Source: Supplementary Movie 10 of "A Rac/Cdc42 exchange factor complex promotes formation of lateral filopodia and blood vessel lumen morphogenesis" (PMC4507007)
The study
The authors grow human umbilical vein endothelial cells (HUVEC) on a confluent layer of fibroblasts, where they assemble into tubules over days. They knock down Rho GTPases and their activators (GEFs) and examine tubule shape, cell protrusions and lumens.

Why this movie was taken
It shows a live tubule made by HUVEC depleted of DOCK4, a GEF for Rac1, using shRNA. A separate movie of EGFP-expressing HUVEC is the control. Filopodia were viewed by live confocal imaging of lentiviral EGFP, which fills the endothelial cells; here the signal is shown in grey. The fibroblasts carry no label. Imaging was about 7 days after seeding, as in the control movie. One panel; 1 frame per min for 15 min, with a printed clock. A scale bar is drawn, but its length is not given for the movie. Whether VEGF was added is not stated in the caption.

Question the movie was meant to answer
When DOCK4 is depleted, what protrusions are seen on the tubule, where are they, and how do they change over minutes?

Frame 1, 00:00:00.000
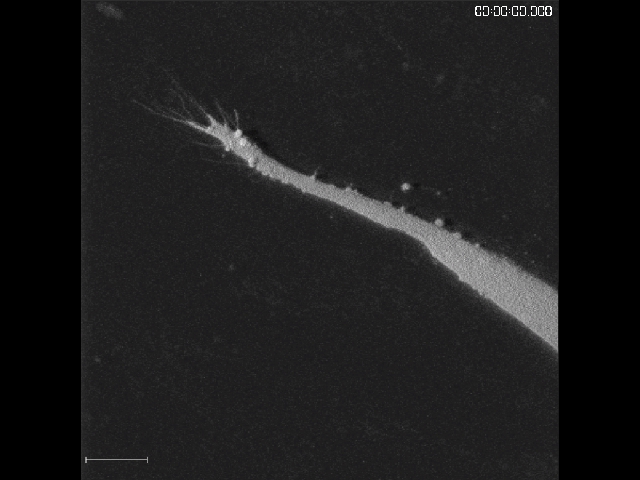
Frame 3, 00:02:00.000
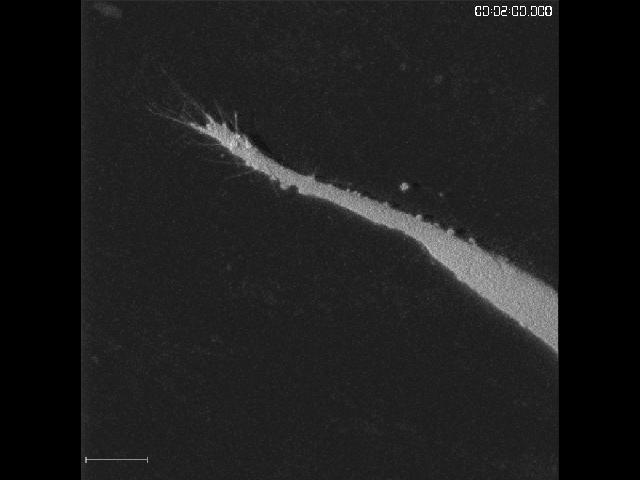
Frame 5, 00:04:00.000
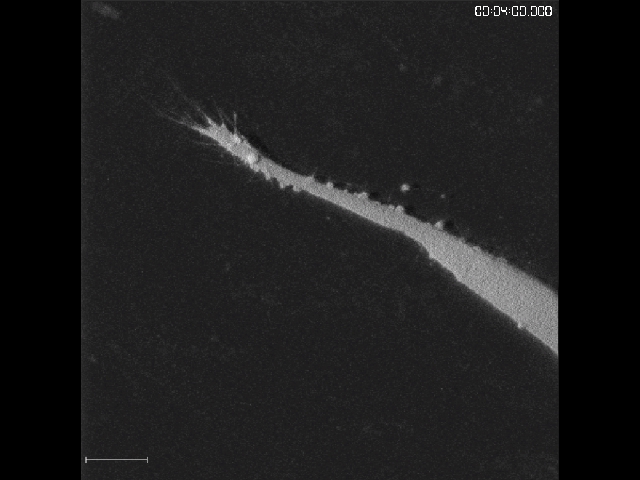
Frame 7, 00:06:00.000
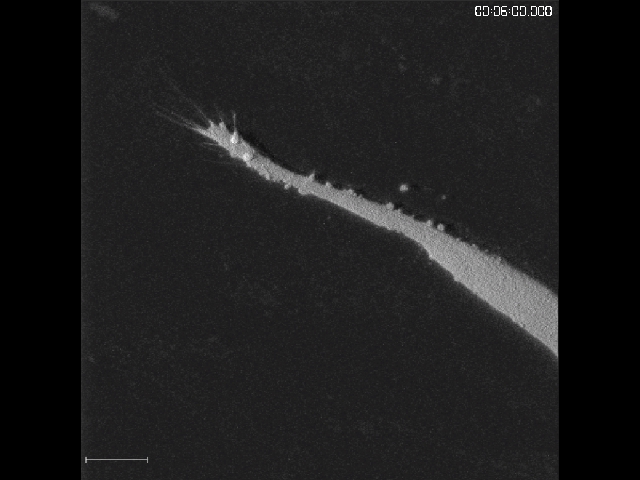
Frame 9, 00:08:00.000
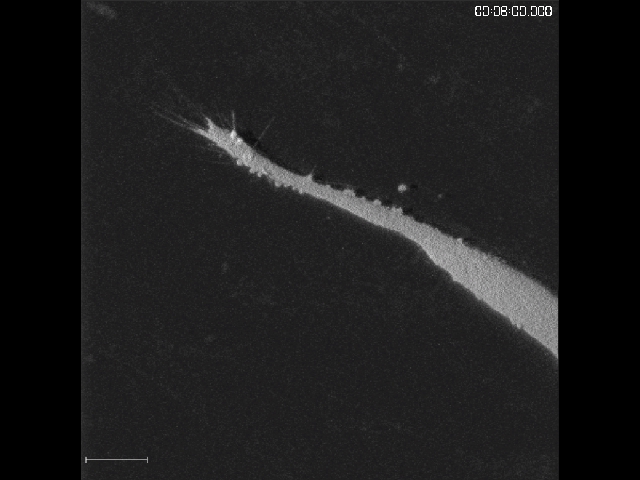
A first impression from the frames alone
Blebbing is one-sided and changes flank along the tubule, near the shaft spike. Seen: behind the shaft spike, bead rows form almost only on the flank that carries the spike, and the opposite shaft flank stays nearly smooth. Ahead of the spike the pattern reverses: lumps cycle on the opposite flank, while the spike-side flank up to the upright tip spike stays mostly smooth. The pattern lasts all 15 min. The tubule bends gently in opposite senses in these two regions, and the blebby flank appears to be the outer (convex) side of each bend. Established: blebs form where cortical pressure exceeds membrane-cortex attachment. Inference: bending, matrix contact or one-sided adhesion may set where the cortex is weak, so DOCK4 loss may reveal a mechanical pattern. Alternatives are different cells forming the two flanks, or viewing angle hiding blebs on one side.

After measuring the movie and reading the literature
Blebs switch sides along one DOCK4-depleted tubule
In one filmed blood-vessel tubule lacking DOCK4, brief membrane bulges kept to one side of the front and the opposite side of the shaft in all 16 frames, switching near a small spike; the cause was not tested.

What could not be tested comes first. There is one tubule, no junction or matrix label, and no other movie that can resolve blebs. The cause of the pattern, and whether DOCK4 loss produces it, are therefore untested.

The authors reported bleb-like bulges on some DOCK4-depleted tubules, citing this movie. Here I asked whether they keep to one side. In front and shaft they do. Ahead of the spike, 47 bumps were counted on the lower flank and 3 on the upper; behind it, 86 on the upper and 11 on the lower. Each direction holds in 16 of 16 frames, though these frames all show the same tubule. The side changes near the spike, but the rearmost lower bump varies from x 311 to 364 around a spike at 359, and in three frames lies slightly behind it.

Two measurements narrow the claim. In the wide trunk the count is 36 upper and 39 lower, partly static ledges, so one-sidedness is not secure there. At the tip, bumps are again more frequent on the upper side, 23 against 8, with filopodia bases included.

Visibility at the edge does not explain the pattern: synthetic bumps were recovered in 45-48 of 48 trials on every edge segment, and one light direction cannot reverse the side. My test for blebs on the tubule's face failed its own control (28 of 48), so a bleb-prone strip winding round the tubule remains possible.

The bend idea is only partly supported. The blebby side is coarsely the outer side, rho 0.53-0.80, but with two domains this is close to a single coincidence. In the straight shaft the correlation vanishes while blebs stay on one side, 62 against 1; where the bend slightly reverses they stay on the upper side, 21 against 1. In Dictyostelium, blebs favour concave regions, the opposite sign.

I lean, at about 40%, to two surface domains meeting near the spike. Shaft bumps recur at fixed sites above chance and front lumps are not shown to, which fits but does not prove it. The paper's model draws DOCK4-less cords as cells end to end, so a cell border is possible.

Fig. 3 and Supplementary Fig. 3b show no such switch, and the control shows filopodia on both flanks. What is left as new is a spatial arrangement in one tubule. Z-stacks of several blebbing tubules with junction and collagen IV labels would decide between cell border, matrix contact, winding strip and bend.

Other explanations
(1) Bend curvature sets the side (first reader), about 25%. For: coarse sign agrees, rho 0.53-0.80 between side bias and centreline curvature. Against: effectively two domains in one tubule, so shift-test p values are not evidence; rho is -0.04 to -0.15 in the straight shaft; where the centreline bends slightly the other way (x 418-440) blebs remain upper, 21 against 1; trunk edges are both convex with no secure bias. No bending change occurred, so cause is untested.
(2) A bleb-prone strip winds round the tubule, or tilt hides one side, about 25%. For: the movie is a shadowed projection, and bright lumps sit on the tip and front face. My test for lumps on the face at the switch was uninformative: plain texture also passed the threshold (shaft 11-14 of 16 frames, trunk 16 of 16) and synthetic face bumps were found in only 28 of 48. So a crossing strip, above or below, is not excluded.
(3) Lighting, threshold or focus artefact, about 5%: contradicted by edge bump recovery and by reversal under one light direction.
(4) Damage or phototoxicity, about 5%: can make blebs, does not explain opposite flanks; not excluded.

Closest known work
PMC4507007 (source; passages and figures opened): same movie and blebs; side and switch not described in what I read.
PMC5532237 (passages opened) is the nearest on spatial rule: in Dictyostelium, geometry influences bleb sites, but blebs favour CONCAVE regions, opposite to the first reader's idea, in single cells; geometry alone fails to give the front bias of elongated cells.
PMC7603353 (passages opened): endothelial blebs on apical and basal membranes after Marcksl1 overexpression, and basal blebs after Latrunculin B or laser ablation, under blood flow; no left-right switch in passages read.
PMC7339229 (passages opened): drug-induced endothelial blebbing needs FAK and Rho/ROCK; Rac and Cdc42 inhibitors had no effect; isolated cells.
PMC12784968 (not opened; abstract opening only): blebbing in KRAS-mutant endothelial spheroids.
Left as new: only the opposite-sided arrangement with a switch near the spike, in one tubule.

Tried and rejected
Lighting/threshold artefact: not supported. First curvature run gave NaN and was redone. Shift-test p values discarded: two domains only. Face-lump test for a winding strip: uninformative (28/48 synthetic face bumps found; plain texture also passed), so my earlier statement that no row crosses the face is withdrawn. Trunk one-sidedness: not kept, 36 against 39. Recurrence of shaft sites survives drift corrections of 0-9 px and removal of two long-lived sites, but weaker. Control filopodia by side: not used; the lower-left excess at y 360-420 (8.19 against 3.0 per frame) is near a brightness step, and shows that one-sided protrusions can occur in a control. Control frame 15 is brighter than its neighbours. Hourly movies too coarse. I did not run the edge trace for blebs on the control.

